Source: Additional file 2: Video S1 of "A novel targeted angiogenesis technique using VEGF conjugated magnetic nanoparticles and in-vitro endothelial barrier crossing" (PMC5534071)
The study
The author couples the growth factor VEGF to magnetic nanoparticles (about 200 nm) and tests in culture how human umbilical vein endothelial cells (HUVEC) respond to them.

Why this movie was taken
HUVEC spheroids were cultured in a microfluidic chip, in a vertical sandwich: nutrients on top, then collagen hydrogel, spheroids, and collagen hydrogel at the bottom. Here the VEGF nanoparticles were placed only in the lower (basal) hydrogel. Companion movies have them in the upper gel, in both gels, or in neither. The single panel is a 3D rendering of a confocal Z-stack, merging green fluorescence with bright field (grey). The paper mentions both green fluorescent protein and fluorescently tagged particles, so what green marks here is unsure. Printed box: 408.60 x 409.41 µm, 200 µm deep, z step 10 µm; the z axis label points down. The methods give images every 30 min for 5 h, but no clock is printed and the timing of this file is unconfirmed.

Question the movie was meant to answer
With nanoparticles only in the lower gel, do the spheroids change shape or extend over time, and if so in which direction?

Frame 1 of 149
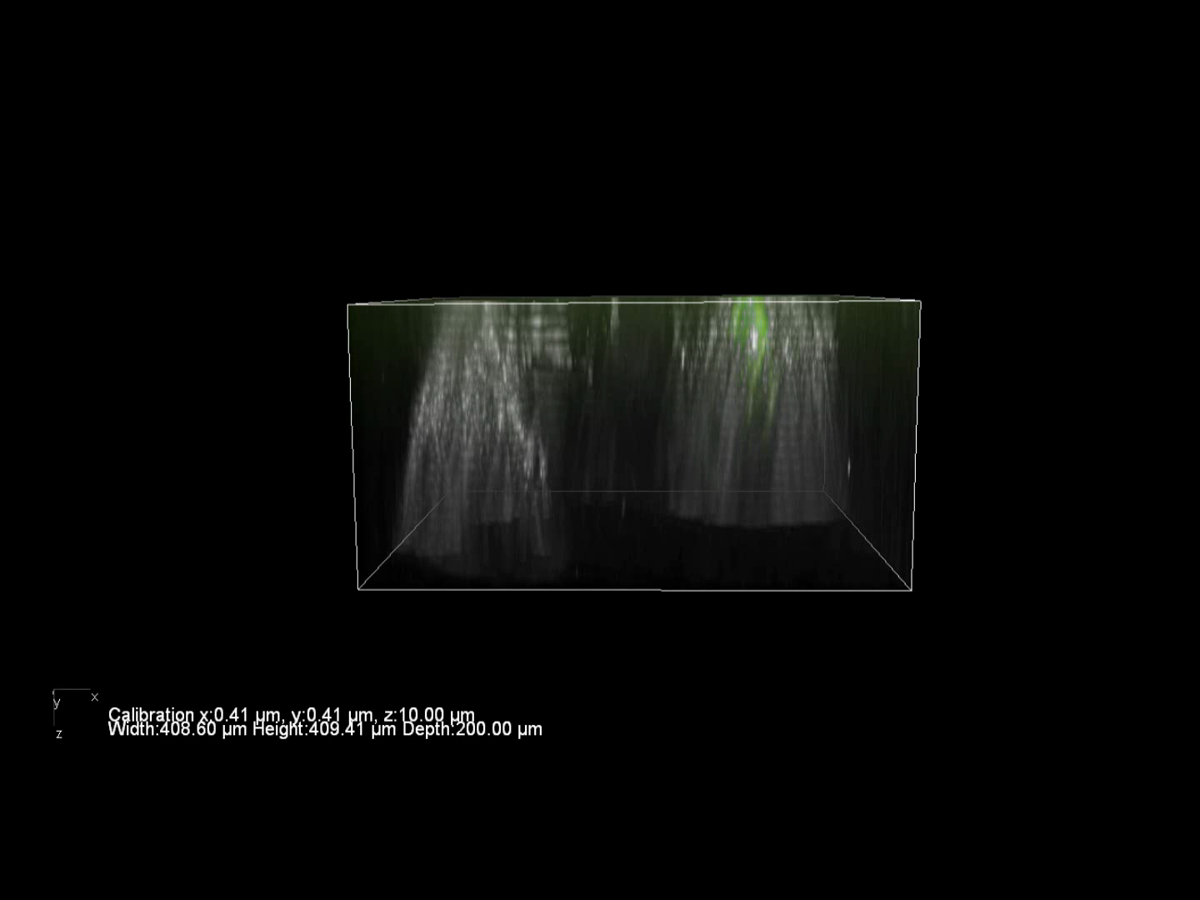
Two endothelial spheroids, each roughly 100 µm or more across, sit side by side in collagen, with what looks like cell-free gel between them. In such aggregates, HUVECs hold together through VE-cadherin junctions and read VEGF mainly through the receptor VEGFR2. In other sprouting assays, VEGF-activated cells loosen their junctions, extend filopodia up the gradient, cut collagen with membrane-bound proteases and lead followers outward, while Delta-Notch signalling limits how many cells lead. Particles of about 200 nm should diffuse slowly through collagen, so VEGF coupled to them probably stays a local, basal cue, opposite the nutrients above. The experiment asks whether that one-sided cue polarises the spheroids or makes them extend.

At this starting point neither spheroid shows a sprout I can identify. The long vertical streaks are not evidence of extension, because bright-field contrast smears through depth and the optical sections are 10 µm apart. Green signal is concentrated in the upper part of one spheroid, tapering downward, and is nearly absent from the other. It could mark a few GFP-expressing cells or tagged particles held by cells; its position alone cannot tell us which, nor whether the box's downward axis is truly basal. This is the baseline for judging any directional change.

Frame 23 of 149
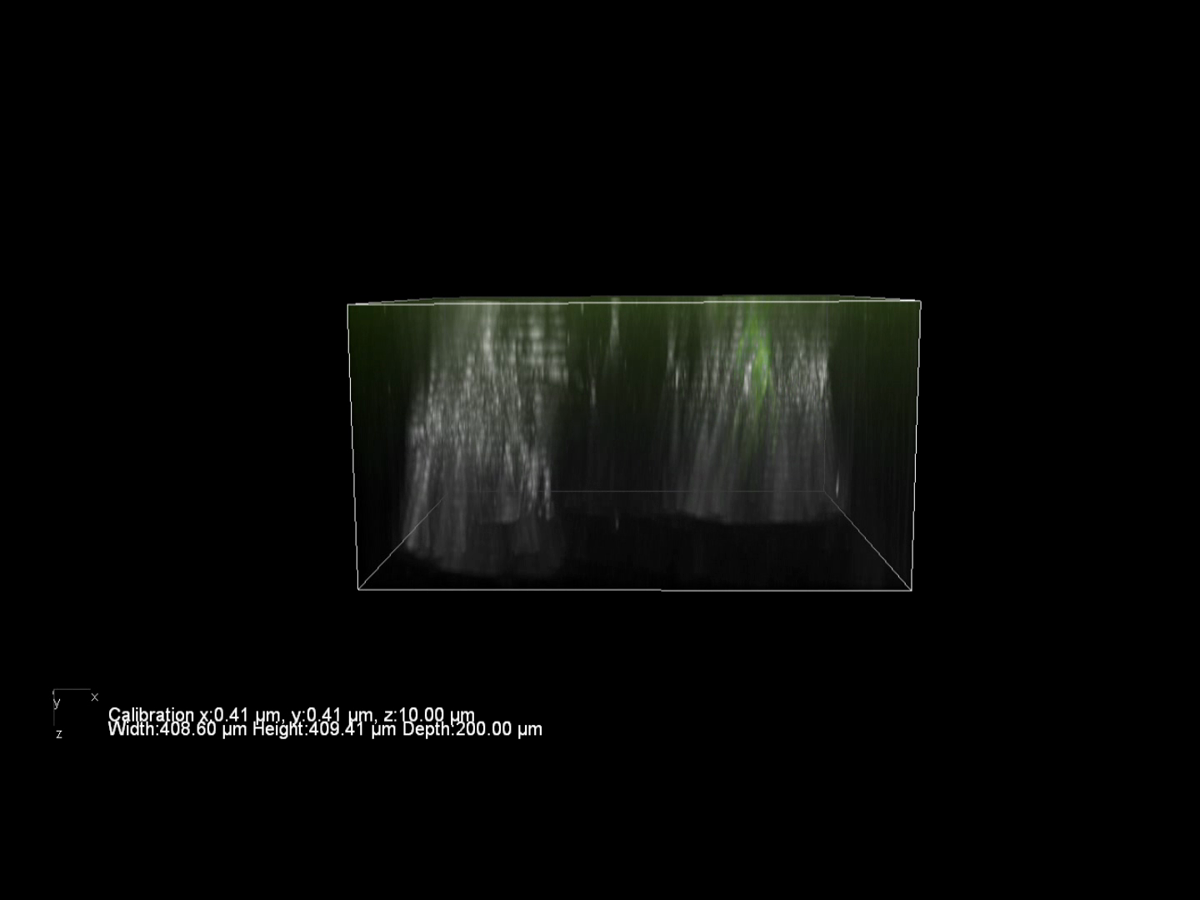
Neither spheroid has yet made a basal extension I can identify. The densely textured, cell-rich zone of both now lies some 20–30 µm deeper, and no separate strand enters the gel below. An isolated speck in the gel beside one spheroid went down too, by roughly two optical sections. VEGF-driven migration should not carry a detached object along with two separate spheroids, so collagen settling or focus drift probably explains most of this shift. The faint lower limits stay put while everything above them sinks. They are probably where each spheroid's out-of-focus shadow meets the floor of the imaged volume, so they cannot show whether cells advance basally.

The green patch descended with its host spheroid and stayed inside it, while losing about a third of its signal. That fits labelled cells, or tagged particles held by cells, rather than particles spreading freely. Each spheroid's upper part also looks sparser, perhaps from local cell rearrangement, though a shift of the imaged slab could produce the same look. A directional response would need one spheroid to change relative to the speck and to its neighbour.

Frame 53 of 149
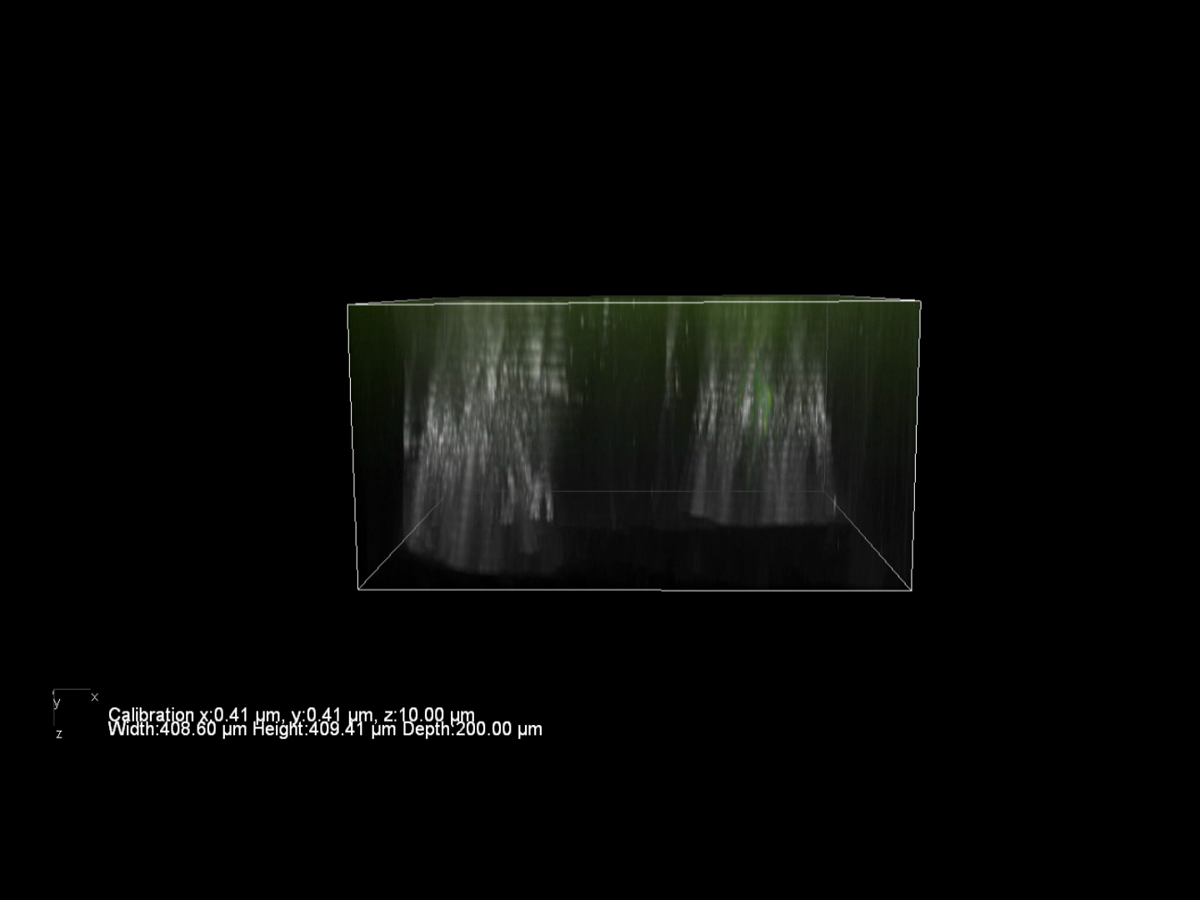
The spheroid carrying the green signal is losing its edge toward its neighbour rather than sprouting. A dark gap opens behind a thin marginal strip, which stays where the old edge was and dims, while the bright edge of the remaining spheroid lies roughly 20 µm further in. The cell-rich column in the interior does not move sideways, so neither a rigid shift nor contraction of the whole aggregate fits well. Marginal cells have probably loosened their VE-cadherin contacts and separated, although rounding up, death or movement out of the imaged depth could look similar.

Descent is still weak evidence of attraction to basal VEGF. A detached speck near this spheroid's base sank by about 15 µm and the neighbour's texture by 15–20 µm, close to one optical section per stack. The green-bearing spheroid's texture and its patch sank farther, about 30 µm, and the patch became smaller and lost more than half its signal. Uneven settling of the gel could explain the difference, and bleaching or a focus shift could explain part of the fading; inward or downward movement of labelled cells remains possible. Neither spheroid sends an identifiable strand into the gel below.

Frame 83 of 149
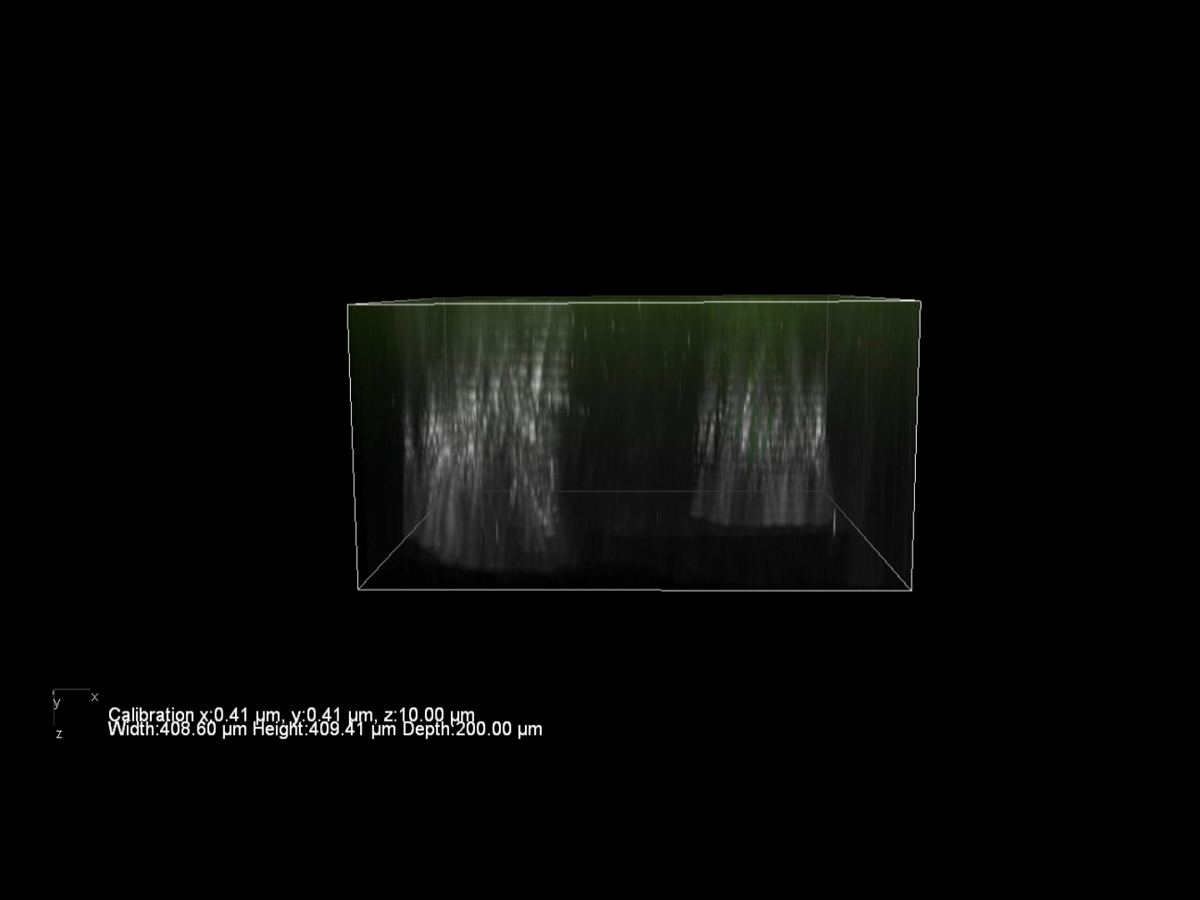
The green-bearing spheroid finishes losing its first marginal strip: the strip left standing between the spheroids thins, then disappears, while the edge behind it holds and the base narrows by only a few micrometres more. The strip's cells may have retracted, detached or left the imaged depth. The spheroid's cell-rich texture sinks roughly another 20 µm and its upper part thins further. A speck beside its base sank by about the same amount, so settling or focus drift is enough to explain this descent.

In the neighbour, a darker cleft opens between cell groups low in the spheroid, and a cluster on the lower facing margin reaches about 10 µm deeper by the end, much as its upper part does. Local cell rearrangement is possible, but one optical section is too little to call a basal sprout. The green signal fades mostly in the first half, consistent with bleaching or altered depth; it does not spread into the lower gel.

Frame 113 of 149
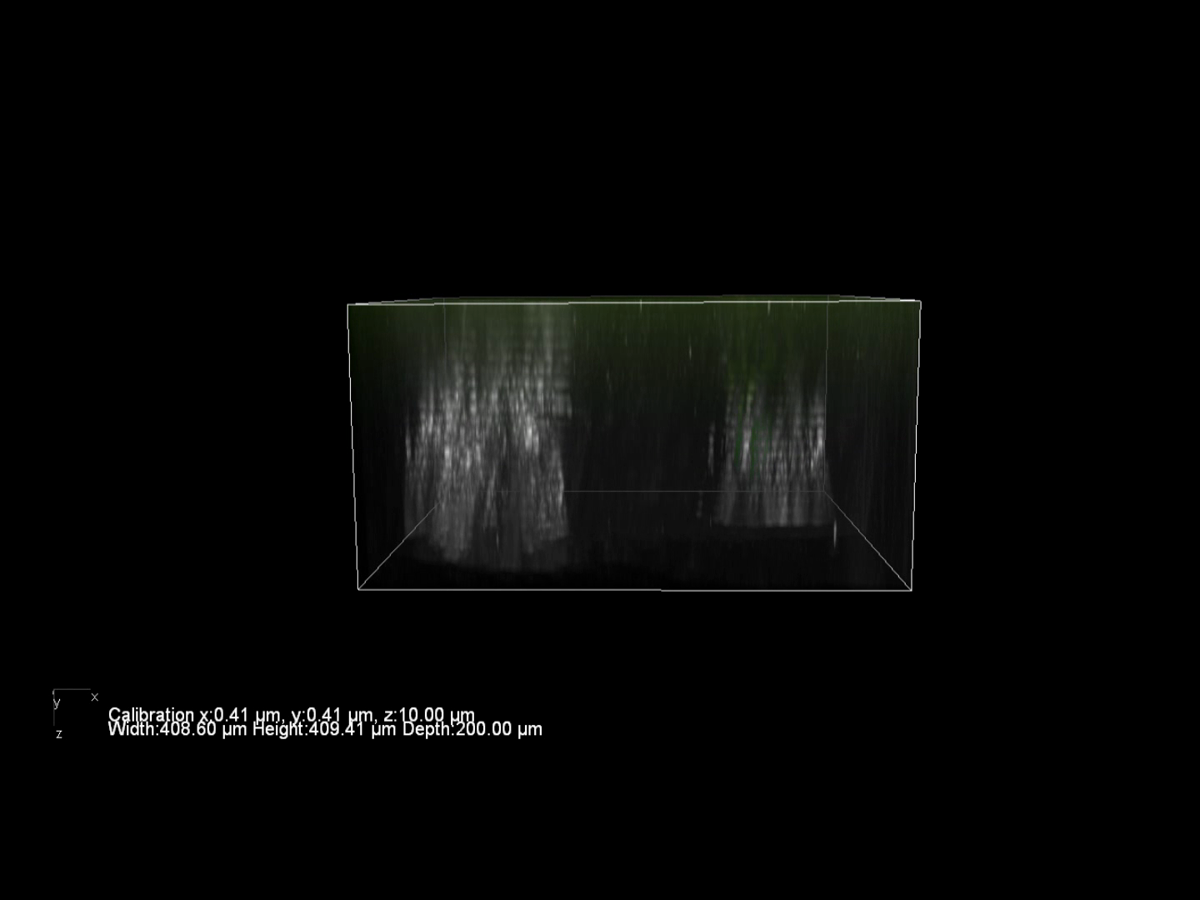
The green-bearing spheroid loses more of its margin toward its neighbour, and does not visibly extend basally. A dark gap widens behind what is now the outermost cell-rich strip. The strip then thins to isolated fragments, leaving the base roughly 25 µm narrower. The bright interior strand and green patch stay nearly in place sideways, so neither a rigid shift nor uniform contraction fits well. This repeats the way the first marginal strip was lost, so the spheroid seems to shed its facing edge layer by layer. Marginal cells probably loosened their attachments and detached, rounded up or left the imaged depth; weakened VE-cadherin junctions or cell death could underlie this, but neither is visible.

The neighbour's lower facing margin bulges outward by nearly 10 µm and its texture fills deeper, while the cleft inside it persists and becomes narrower and sharper. That suggests local cell rearrangement, and no sprout emerges. The basal speck sinks by less than one optical section and the texture of both spheroids by one or two, so depth drift still complicates any claim of attraction to VEGF.

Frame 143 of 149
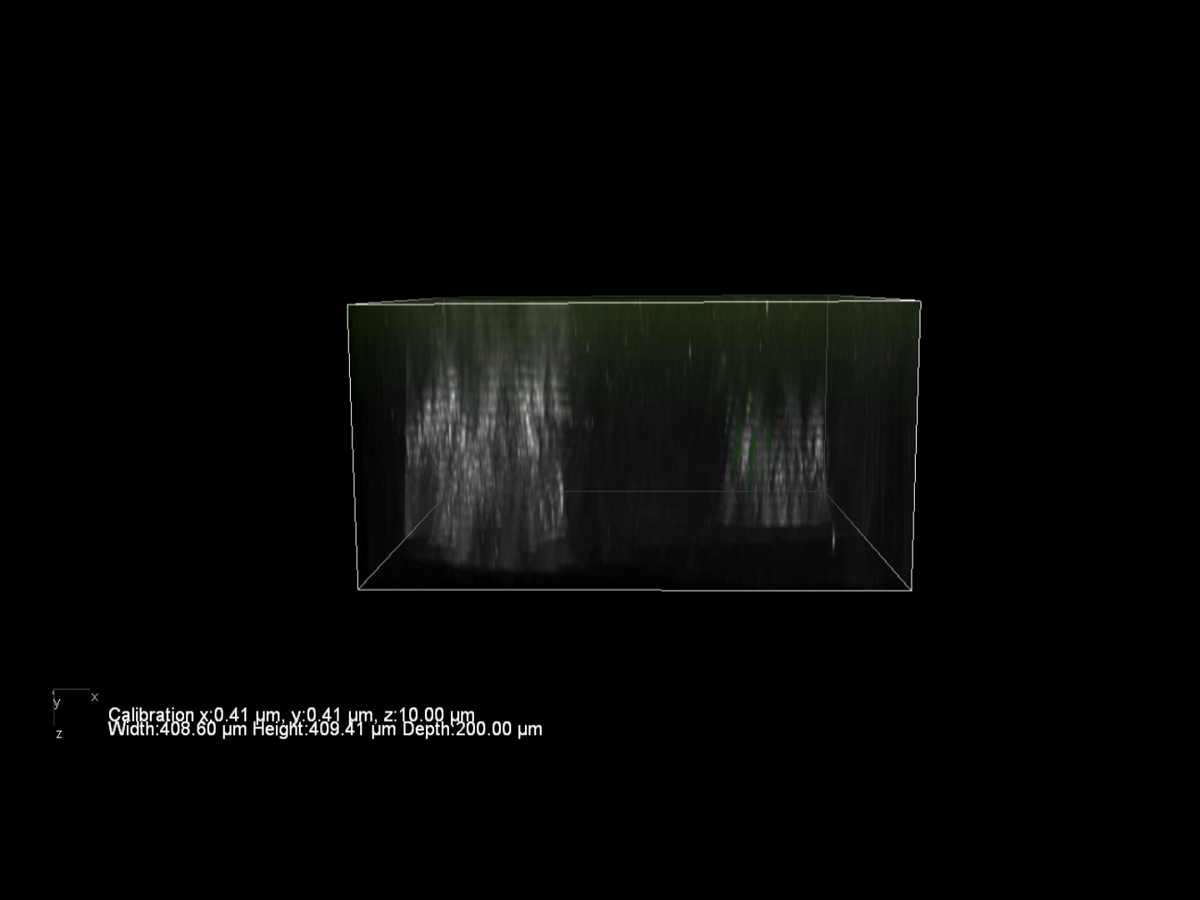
The neighbour's cells are rearranging within a nearly fixed outline. A notch opens between cell-rich columns in its upper part, while texture partly fills the central cleft below. That cleft now looks like a transient gap between shifting cell groups, not a developing lumen or lasting split. Cells exchanging VE-cadherin contacts and pulling with actomyosin could do this, though bright-field streaks prevent tracking single cells. The lower facing margin stops bulging, weakening the case for an outgrowth there. A few faint specks appear just beyond the upper facing margin; they could be shed material or protrusion tips, but no visible strand joins them to the spheroid.

The green-bearing spheroid loses its last marginal fragments, while its base holds its width. Its green patch persists inside, smaller and slightly dimmer. The texture of both spheroids now stays at the same depth and the basal speck sinks by less than one optical section, so the internal changes are harder to blame on drift. Neither spheroid sprouts toward the lower gel within the imaged depth, although a few hours may be too short.

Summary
The chip tests whether VEGF held on slow-diffusing particles below the spheroids can act as a one-sided cue. In other assays, VEGFR2 signalling drives VE-cadherin endocytosis and weakens endothelial adhesion (PMC4961802), and leading cells invade collagen. Here both spheroids change shape or internal texture, but neither visibly sprouts.

The file shows only eleven separate stacks, each held for about 15 frames. That matches one stack every 30 min for 5 h, so frames 23, 53, 83, 113 and 143 would be hours 1 to 5; no clock is printed.

From frame 1 to about frame 113, the cell-rich texture of both spheroids and a detached speck sink together, often by one optical section per stack, and the spheroid textures then stop. Settling or focus drift probably dominates. The green-bearing spheroid loses its neighbour-facing edge in two rounds: one strip separates by frame 53 and is gone by frame 83, and a second breaks up by frame 113 and vanishes by frame 143. Its base narrows by about 40%, while its interior column stays in place. The other spheroid's cell groups shift, opening a cleft by frame 83 that partly refills by frame 143.

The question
The movie answers partly. The spheroids do change shape: one narrows from its neighbour-facing side (frames 1, 53, 83 and 113), while the other goes from tapered to more column-like and rearranges inside (frames 1, 113 and 143). The second change may be partly optical, because the out-of-focus shadow changes as a spheroid sinks. I see no convincing extension in any direction. The fixed lower limits cannot settle the basal direction, since they are probably the floor of the imaged volume, and the speck's descent makes attraction to basal VEGF a weak explanation. The neighbour's lateral bulge at frame 113 was small and did not continue. Short or thin sprouts, or sprouts pointing toward the viewer, could be missed.

The companions help. With particles in the upper gel, spheroids send clear strands sideways within the same number of stacks, so this chip can show sprouting in that time. The particle-free spheroid keeps its outline and sends out no strand, though its crown also changes from a dome to a ring. Viewing angles differ and each condition is one movie, so the edge loss here cannot yet be attributed to the particles.

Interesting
1. One spheroid loses its margin strip by strip while its neighbour and the particle-free spheroid keep their outlines. This could reflect differences in viability, junction strength or collagen attachment. I am fairly sure of the loss, unsure of the cause. Live-dead dyes, VE-cadherin imaging and replicate spheroids would test it.

2. A cleft opens and partly fills inside the neighbour, and the filling continues after its texture has stopped sinking. Cells may be exchanging places, as endothelial cells do in other sprouting assays (PMC4961802), without any visible invasion. My confidence is moderate, because bright-field streaks hide single cells. Nuclear tracking with embedded fiducial beads, with and without VEGFR2 inhibition, would test it.

3. The compact green patch sinks and loses most of its signal inside its host, while a diffuse haze persists at the upper end of the box. The particle-free companion shows no green, and both other particle movies show green across the gel. If display settings match, that favours a particle-linked haze over medium autofluorescence. The haze would then be on the unexpected side unless the axis is inverted, in which case the sinking is not basal at all. My confidence is low. A second particle dye, a marked gel interface and a bleaching control would help.

